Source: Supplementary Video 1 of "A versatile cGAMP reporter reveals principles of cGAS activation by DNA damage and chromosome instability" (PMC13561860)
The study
The authors build a FRET reporter for cGAMP, the messenger made by the DNA sensor cGAS, to follow cGAS activation in single living cells. The cGAMP-binding domain of mouse STING sits between the fluorescent proteins mTurquoise2 (donor) and YPet (acceptor); ligand binding is designed to raise FRET.

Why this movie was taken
It is part of the basic testing of the reporter. Human MCF10A breast epithelial cells stably expressing it, mainly in the cytoplasm, were filmed live by spinning-disk confocal microscopy (20x objective). Three stacked panels, as labelled: top, DMXAA (10 µg/ml, STING agonist); middle, diABZI (1 µM, STING agonist); bottom, DNA transfection. The labels are absent in the first frame; they may mark when each treatment was added. The colour map runs from dark purple to yellow; brighter presumably means higher FRET signal, but no colour key is given. The clock runs from 00:00 to 16:00 (hh:mm) over 97 frames, about 10 min apart if evenly spaced. No scale bar is visible in the first or last frame.

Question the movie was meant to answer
Does the reporter signal change after each treatment, and if so, when and in which cells?

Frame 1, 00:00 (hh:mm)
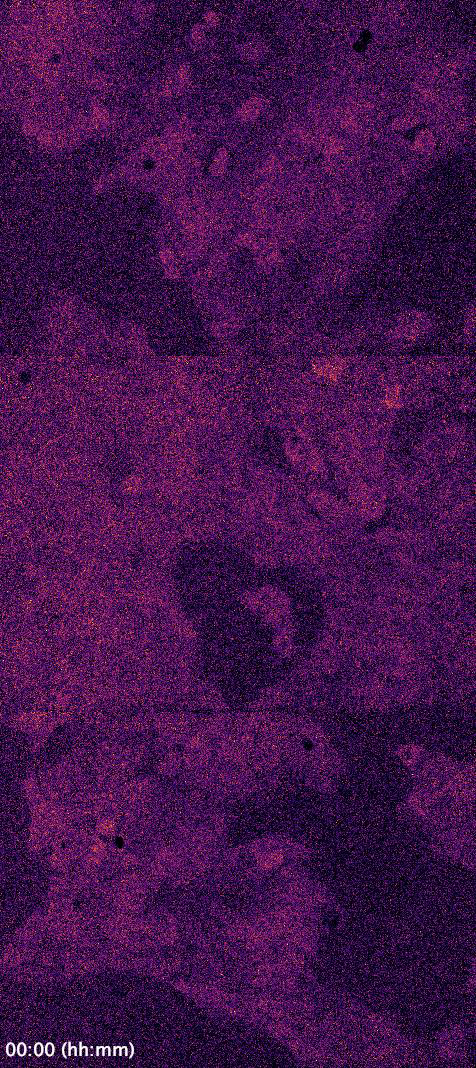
MCF10A cells grow as epithelial islands, and here they carry a sensor for the second step of cytosolic DNA detection. Normally, cGAS binds double-stranded DNA and makes cGAMP from ATP and GTP; cGAMP then occupies a STING dimer, whose ligand-binding domain closes over it. The reporter borrows that domain from mouse STING, so binding should change the geometry between mTurquoise2 and YPet and raise FRET, as it does in an earlier mouse-STING sensor (PMC7363834).

The three treatments enter this pathway at different points. DMXAA, which activates mouse STING but is at most a partial agonist of human STING (PMC10963404), and diABZI, known to act on both, should load the sensor directly without cGAS. Transfected DNA must first enter a cell, reach cGAS and drive cGAMP synthesis, so its response would probably be slower and vary from cell to cell, unless cGAMP spreads through gap junctions.

At this point the cells look unstimulated: all three panels show low, fairly even FRET signal across the islands, only modestly above the cell-free gaps, and no treatment label is present. A few compact cells or patches are slightly brighter, including some in the DNA panel. These are probably thicker, rounded or strongly expressing cells; basal cGAMP cannot be excluded, but one noisy frame does not support it.

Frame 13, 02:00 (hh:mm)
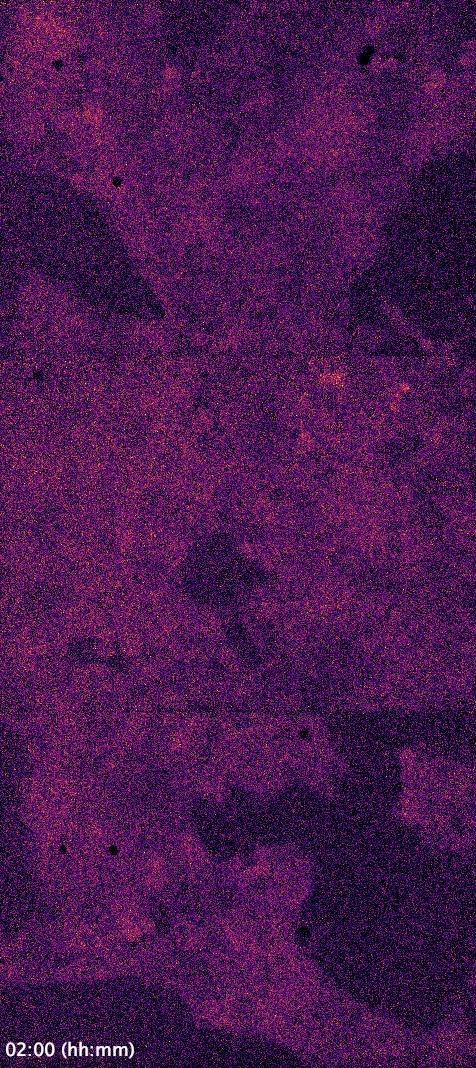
The reporter is still at baseline, and what changes is the behaviour of the epithelium. No treatment label has appeared and none of the three fields shows a sustained FRET rise, so these two hours probably serve as a pre-stimulus control: there is no sign that cGAMP or agonist is loading the STING domain.

Meanwhile the MCF10A cells crawl and spread. In the diABZI panel, cells around the central gap, joined by the small group inside it, close most of it progressively, leaving a small remnant. Cells also advance into the left-hand gap of the DMXAA panel, while the DNA-panel islands mainly reshape their edges. Protrusion driven by actin probably powers this, as in other MCF10A sheets.

Many of the compact brighter cells move, then flatten or blend into the sheet, which favours cell thickness over basal cGAMP as the source of their brightness. Two small bright patches in the diABZI panel persist without spreading, so they remain unexplained.

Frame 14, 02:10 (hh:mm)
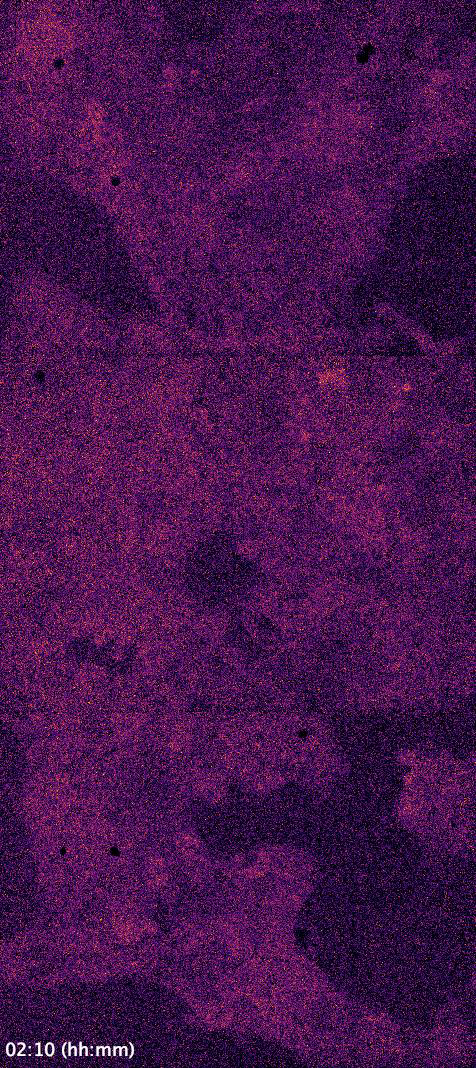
The reporter stays at baseline: over these ten minutes no panel shows a FRET rise above frame-to-frame noise, and still no treatment label has appeared. The STING domain is therefore probably still mostly unoccupied, although a small or partial ligand load would be lost in this noise. If an agonist had only just been added, its entry and binding would not yet be detectable here.

The epithelium barely moves. In the diABZI panel, the central gap is still open with about the same outline, and the small cleft beside it looks slightly wider, which probably reflects neighbouring cells shifting their edges rather than a response to treatment. Of that panel's two unexplained bright patches, the larger persists and the smaller is now a compact spot; neither has spread to its neighbours, so there is no sign of cGAMP passing between cells.

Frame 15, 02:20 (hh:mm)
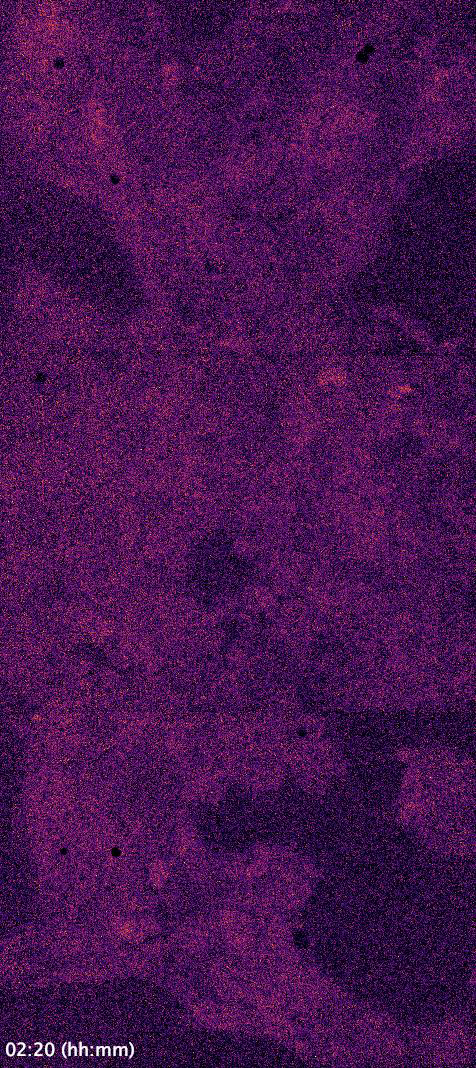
No ligand response has started. Over these ten minutes the cells hold their baseline in the DMXAA and DNA panels, and those in the diABZI panel dim by only about 4%, within the earlier fluctuation; no treatment label has appeared. The speckle is weaker and the cell-free areas slightly brighter in all three panels, so the cells stand out less. Ligand closing over the STING domain should raise FRET inside cells, and agonist and DNA should act at different speeds, so this shared loss of contrast is probably an imaging change rather than a change in sensor occupancy. Reagent addition could have disturbed the cultures, but this frame cannot show that, and a small rise in occupancy would be lost here.

The epithelium keeps remodelling slowly. In the diABZI panel, cells beside the small cleft now cover much of its right half, reversing its slight widening and fitting ordinary edge movement; the central gap remains open. The larger bright patch there stays put, while the smaller one stretches into a short streak, probably a cell or fragment changing shape. Neither shows signal spreading into neighbours.

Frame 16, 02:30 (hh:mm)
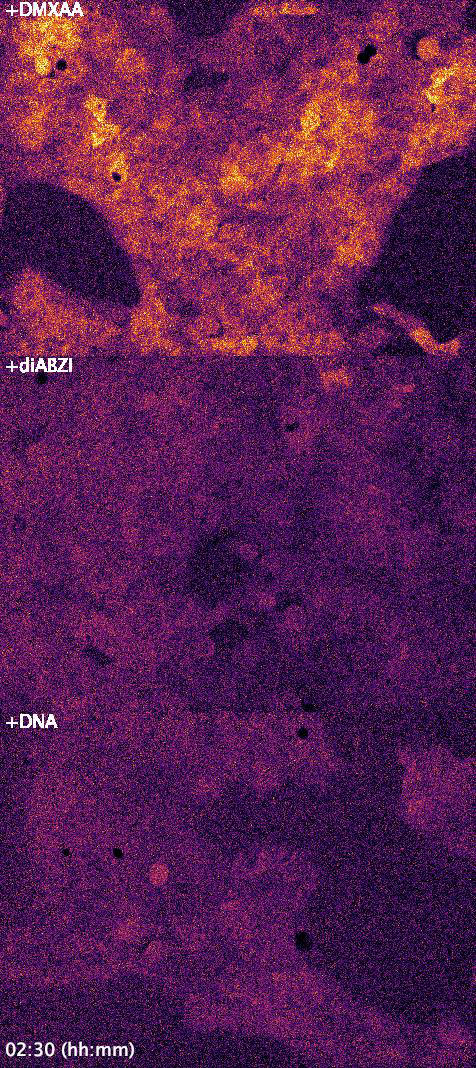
DMXAA appears to be engaging the sensor: throughout the DMXAA-treated epithelium, reporter signal rises strongly within one ten-minute interval, as all three treatment labels appear. DMXAA probably crosses the plasma membrane and binds the mouse STING domain, closing it and raising FRET, with no need for cGAS. The response spans the sheet but is patchy, perhaps reflecting reporter level, cell thickness or drug uptake. The cell-free gaps stay dark, arguing against bright medium, although drug fluorescence inside cells is not excluded.

The diABZI and DNA cultures remain near baseline, so the rise is treatment-specific. DNA must still enter cells and drive cGAMP synthesis. diABZI may enter slowly, but in structural work it activates STING without closing its lid; my earlier assumption that direct loading should raise FRET may therefore fail for this agonist. The compact bright cell in the DNA panel was already brighter than its neighbours and now looks rounder, so it is not evidence of a DNA response.

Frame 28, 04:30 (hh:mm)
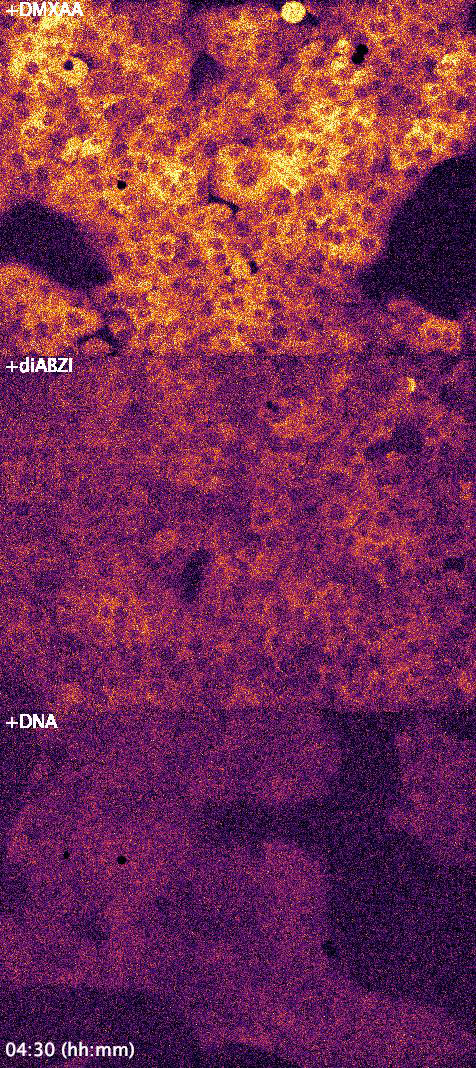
Both agonists now act on the reporter, on different timescales. The DMXAA-treated sheet was already bright and climbs more slowly, so STING-domain occupancy is probably still rising. In the diABZI culture, signal lifts only slightly in the first hour after the labels appear, hardly more than the small drift of the DNA panel, then rises steadily across the sheet, though less than with DMXAA. diABZI therefore does raise FRET. Slower entry or binding could explain the delay; in other cells diABZI also activates human STING about an hour later than a lid-closing agonist (PMC11992164), and its open-lid binding could explain the smaller change.

In both agonist-treated sheets, nuclei emerge as dark discs inside brighter cytoplasm, as expected for a cytoplasmic reporter. DMXAA-treated cells were bright before their nuclei became clear, so a focus or cell-shape change may contribute.

The DNA-treated islands drift up slightly, but so does their cell-free area, so this is not a response. The rounded cell seen there at 02:30 is a touching pair at 02:40, probably a division, and other rounded cells come and go without leaving bright neighbours, so they do not indicate cGAMP spread. Cells continue to close the left-hand DMXAA gap and the central diABZI gap, so migration persists during ligand loading.

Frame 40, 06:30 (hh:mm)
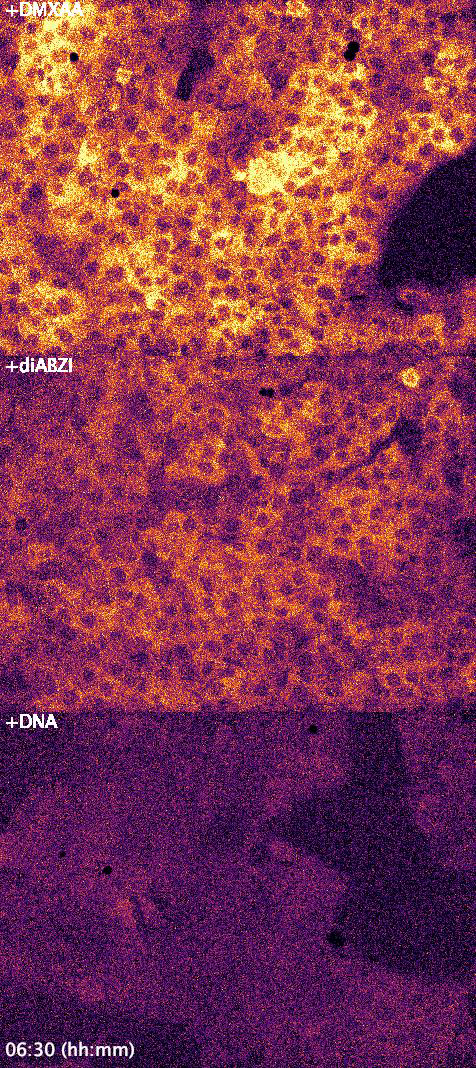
The two agonist-treated sheets are still gaining signal. DMXAA-treated cells gain about 12% over these two hours without flattening off, and few of them are at the display limit, so the reporter does not yet look saturated. Slow loading or growing reporter content and cell thickness could each drive this. The diABZI sheet keeps rising steadily and broadly but remains dimmer, so slow uptake or binding is still plausible; nuclei now stand out throughout as dark discs.

Brightness is not occupancy alone. In the DMXAA sheet, a broad cell or cluster contracts, briefly opening a gap beside it, and becomes intensely bright as it compacts, while spread cells near the gap edges stay dimmer. Cell thickness probably contributes.

DNA-treated cells show no sustained rise four hours after labelling, so any cGAMP remains below detection.

The loaded epithelia stay active: cells seal the left-hand DMXAA gap and the central diABZI gap. A bright rounded DMXAA cell gives way to a touching pair, probably a division. DNA-treated islands also advance, narrowing their gaps.

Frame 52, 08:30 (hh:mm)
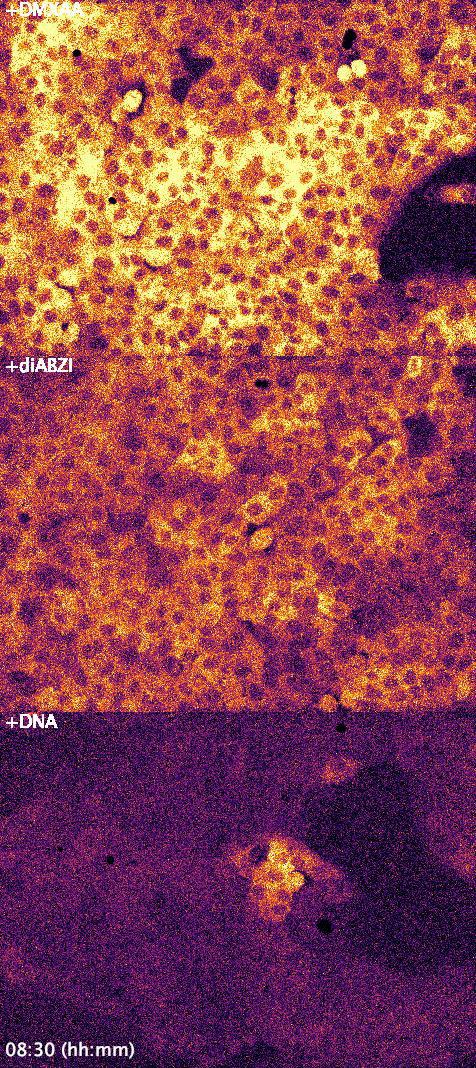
Transfected DNA now produces its first convincing response, about five hours after the labels appeared. In one group at the edge of the cell-free area, a faint signal around 07:30 becomes a bright focus by 07:40–07:50, then spreads over several touching cells by 08:30, with dimmer cells at its margin. One or a few cells have probably received enough DNA to activate cGAS, and cGAMP-loaded STING domains now report it. The outward, graded spread fits cGAMP passing through gap junctions, a route shown in other epithelial cells (PMC6989113), although neighbouring cells activating independently, or cell thickening, could contribute. A second, weaker patch appears farther along the same edge from about 07:50, and cells on the island across the cell-free area begin to brighten from about 08:10; most cells stay at baseline.

The agonist-treated sheets still respond broadly, unlike this local focus. DMXAA-treated cells brighten further, by about 17% in two hours, and diABZI-treated cells rise by a similar fraction but remain dimmer. Their epithelia stay active: a rounded DMXAA-treated cell is followed by a touching pair, probably a division, and diABZI-treated cells shorten and pinch off the cleft's arm.

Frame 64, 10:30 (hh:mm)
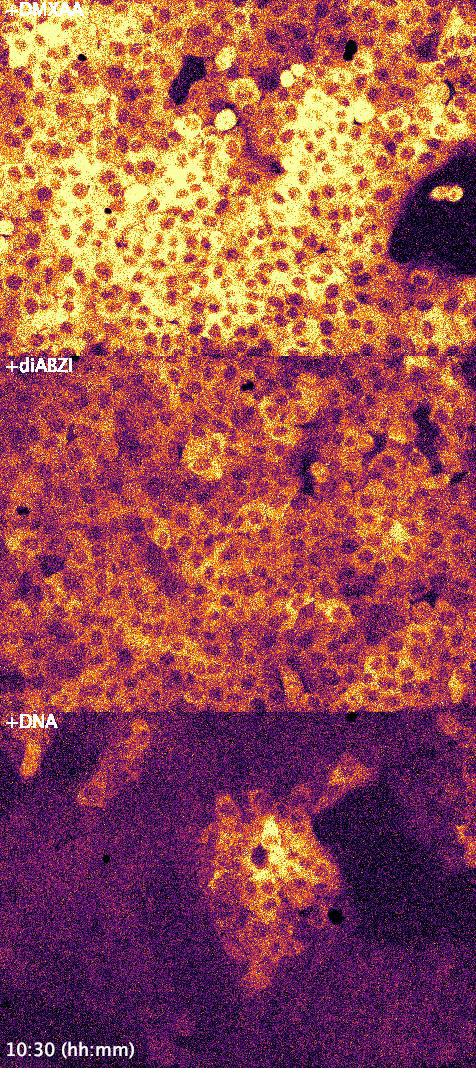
The DNA response spreads through the epithelium cell by cell. The group beside the cell-free area grows steadily from several reporting cells to a few dozen, and nearly every new cell touches one already lit. Signal stays highest in the core and falls toward the rim, as expected if a few source cells keep making cGAMP that diffuses outward through gap junctions. This orderly recruitment makes independent DNA activation of each cell less likely, and clear dark nuclei in the newly lit cells argue against thickening. A dark spot beside the brightest cell, somewhat larger than a nucleus, persists and remains unexplained.

The weaker patch along the edge brightens and is now linked to the group by dim cells. Cells across the cell-free area are clearly lit by about 09:00, and another focus at the far end of the sheet emerges from about 09:00–09:30, joined by a neighbouring strip of cells around 10:10–10:20. These are probably separate DNA-activated sources; most cells stay at baseline.

DMXAA-treated cells gain slightly, while diABZI-treated cells level off at lower signal from about 09:00. In the DMXAA gap, an elongated cell rounds up and becomes a touching pair, probably dividing. diABZI-treated cells pull apart locally, opening clefts.

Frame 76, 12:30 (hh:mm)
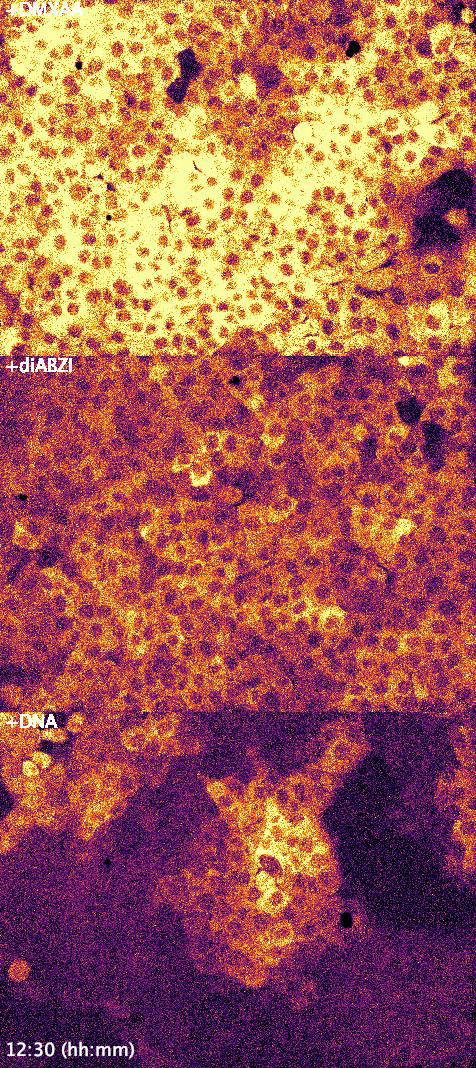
In the DNA-treated epithelium, cGAMP signalling now spreads from several centres. The separate foci at the far end of the sheet widen as touching cells light up, joining into one broad patch by about 11:30, while cells along the opposite edge also brighten. The original group advances mainly into the intact sheet through a dim, graded rim, fitting continued cGAMP passage through gap junctions. Its core hardly brightens further, perhaps because diffusion offsets synthesis. Distant cells remain near baseline, so cGAMP has not spread evenly through the culture.

Reporting cells remain active: in the joined patch, two cells round up by 12:10 and each is followed by a touching pair at 12:20, probably divisions. The dark spot in the original core lightens but persists, stretching as compact bright cells press against it. Elsewhere, a single cell at the edge of the field brightens from about 11:50 while still flat, then rounds up at 12:20–12:30. Rounding adds to its brightness, but the earlier rise suggests that it carries cGAMP; its neighbours in view are not yet lit.

DMXAA-treated cells brighten slightly, and thin, dimmer cells fill most of their gap; diABZI-treated cells hold their plateau and close some clefts.

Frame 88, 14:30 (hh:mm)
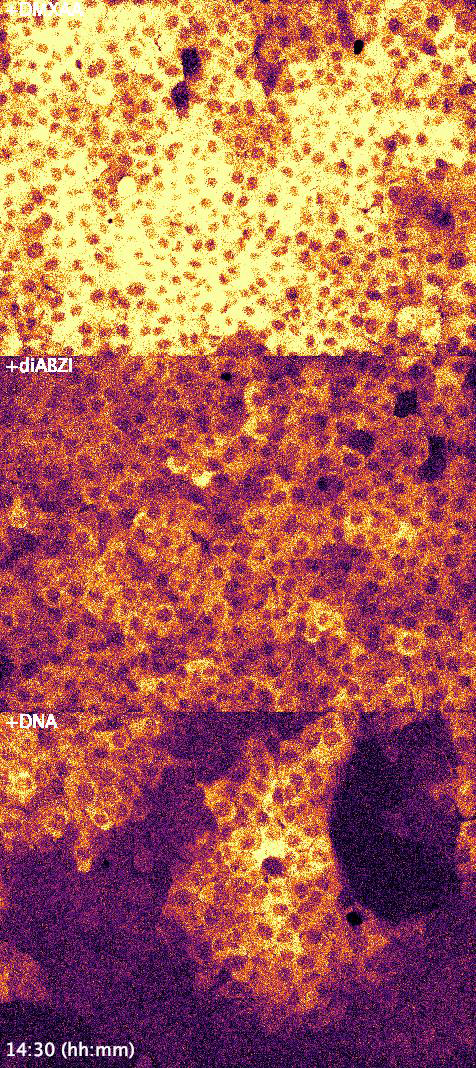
The DNA-treated epithelium keeps relaying cGAMP outward. The original group gains another one or two rows of reporting cells, mainly into the intact sheet away from the other patches, and cells behind the rim brighten. Toward the other large patch its edge hardly moves and becomes a steep drop to unlit neighbours, perhaps because coupling is poor there or because reporter and STING bind cGAMP as it arrives; enzymatic loss inside cells is less likely, since the known hydrolase ENPP1 acts on extracellular cGAMP (PMC9173814). The other large patch becomes more even and widens, so the band of near-baseline cells between the two narrows by about a quarter but still keeps them apart.

The single rounded cell at the field edge divides into a compact cluster by 12:40 and flattens by 13:00, and several adjoining cells report there by 14:30, so it probably marks a further source. The dark spot in the core persists; it is lighter than the cell-free area, suggesting a large nucleus or a cell with little reporter.

DMXAA-treated cells near the gap pull apart and round up from about 12:40, then reseal by about 14:10, while thin cells nearly close the gap. Much of their signal is at the display's limit. diABZI-treated cells hold their plateau.

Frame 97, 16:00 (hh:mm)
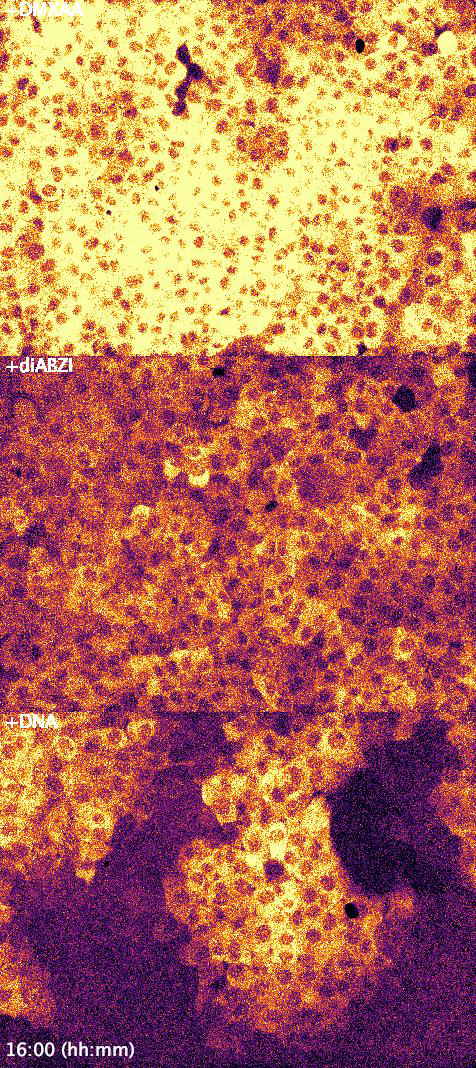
In the DNA-treated epithelium, cGAMP now builds up within the responding territories while they still widen in some directions. In the main group, the rim brightens and signal evens out, and the territory grows by about a fifth. Its front gains almost one cell row in the intact sheet away from the other patches, through a graded rim, but barely moves toward the second patch, where it drops abruptly to near-baseline neighbours. Continued junctional exchange would even out the interior. The nearly halted side could mean poor coupling there, or cGAMP held by reporter and STING as fast as it arrives. The second patch brightens too, still separated by unlit cells, and the later small group more than doubles in area.

Responding cells keep cycling: in the second patch, a compact bright cell at 15:00 is a touching pair by 15:20, and at the main group's free edge a rounded cell at 14:50 is a pair at 15:00, both probably divisions. Cells also move in over the cell-free area. The dark spot in the core persists unexplained.

diABZI-treated cells stay on their plateau; a few round up and pull apart around 15:20, then largely reseal. DMXAA-treated cells remain near the display limit as their gap narrows. Agonists thus load whole sheets, whereas DNA yields delayed, local sources that recruit neighbours.

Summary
The reporter turns ligand binding by a mouse STING domain into FRET, so it can be loaded directly by agonist or indirectly by cGAMP that cGAS makes on DNA. From 00:00 to 02:20 all three MCF10A cultures stayed at baseline while cells crawled and closed gaps. Labels appeared at 02:30, and DMXAA-treated cells brightened across the sheet in that same ten-minute interval, then kept climbing to the end, with much of the sheet reaching the display limit. diABZI-treated cells changed little for about an hour, rose gradually across the sheet, and plateaued at a lower signal from about 09:00. DNA-treated cells remained near baseline until a faint signal around 07:30 became a bright focus by 07:40–07:50. That group grew to a few dozen touching cells by 10:30. Other foci appeared along the same edge from 07:50, across the cell-free area from about 08:10 and at the far end of the sheet from 09:00–09:30, and by 16:00 large bright territories lay beside near-baseline cells. This fits a few cGAS-active cells passing cGAMP to neighbours, probably through gap junctions. Cells kept migrating and probably dividing throughout.

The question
Yes, the signal rises after each treatment. With DMXAA it rises at 02:30 in nearly all cells; with diABZI, clearly only about an hour later, sheet-wide but weaker (04:30, 06:30); with DNA, about five hours later, only in local groups that enlarge (07:30–08:30, 10:30, 16:00). The movie answers when and where clearly, but what the signal means only partly. Exact addition times are assumed from the labels, and there is no vehicle control, separate donor and acceptor signal, or colour key. Drug fluorescence, reporter level and cell thickness could therefore contribute; rounded cells brighten even without a response. Without cGAS-deficient or junction-blocked cells, the DNA response cannot be firmly assigned to cGAMP or its transfer.

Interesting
First, the main DNA-response territory spreads unevenly. Between 14:30 and 16:00 its front gains almost one cell row into the intact sheet but hardly moves toward the second patch, where the edge is sharp and a band of unlit cells persists. Coupling may be poor there, or reporter and STING binding may match supply; the known hydrolase ENPP1 acts on extracellular cGAMP (PMC9173814), so it is a less likely cause. The edge is clear; the cause is a guess. Test with gap-junction dye transfer, connexin knockout and different reporter levels.

Second, diABZI plateaus below DMXAA after a delay, while DMXAA keeps rising. diABZI may enter or bind slowly, and its open-lid binding (PMC11992164) may change FRET less; the long DMXAA climb may partly be growing reporter content or thickness. The difference is clear, but dose is not matched. Test with dose series, donor-normalised FRET, permeabilised cells and purified reporter.

Third, cells in DNA-responding patches round up and are followed by touching pairs (12:10–12:20, 14:50–15:20), so cGAMP may not promptly block mitosis. I am moderately confident they divided; a few events say little about rates. Track a chromatin marker with FRET, and check endogenous STING signalling through phosphorylated IRF3, since the reporter domain itself need not signal.

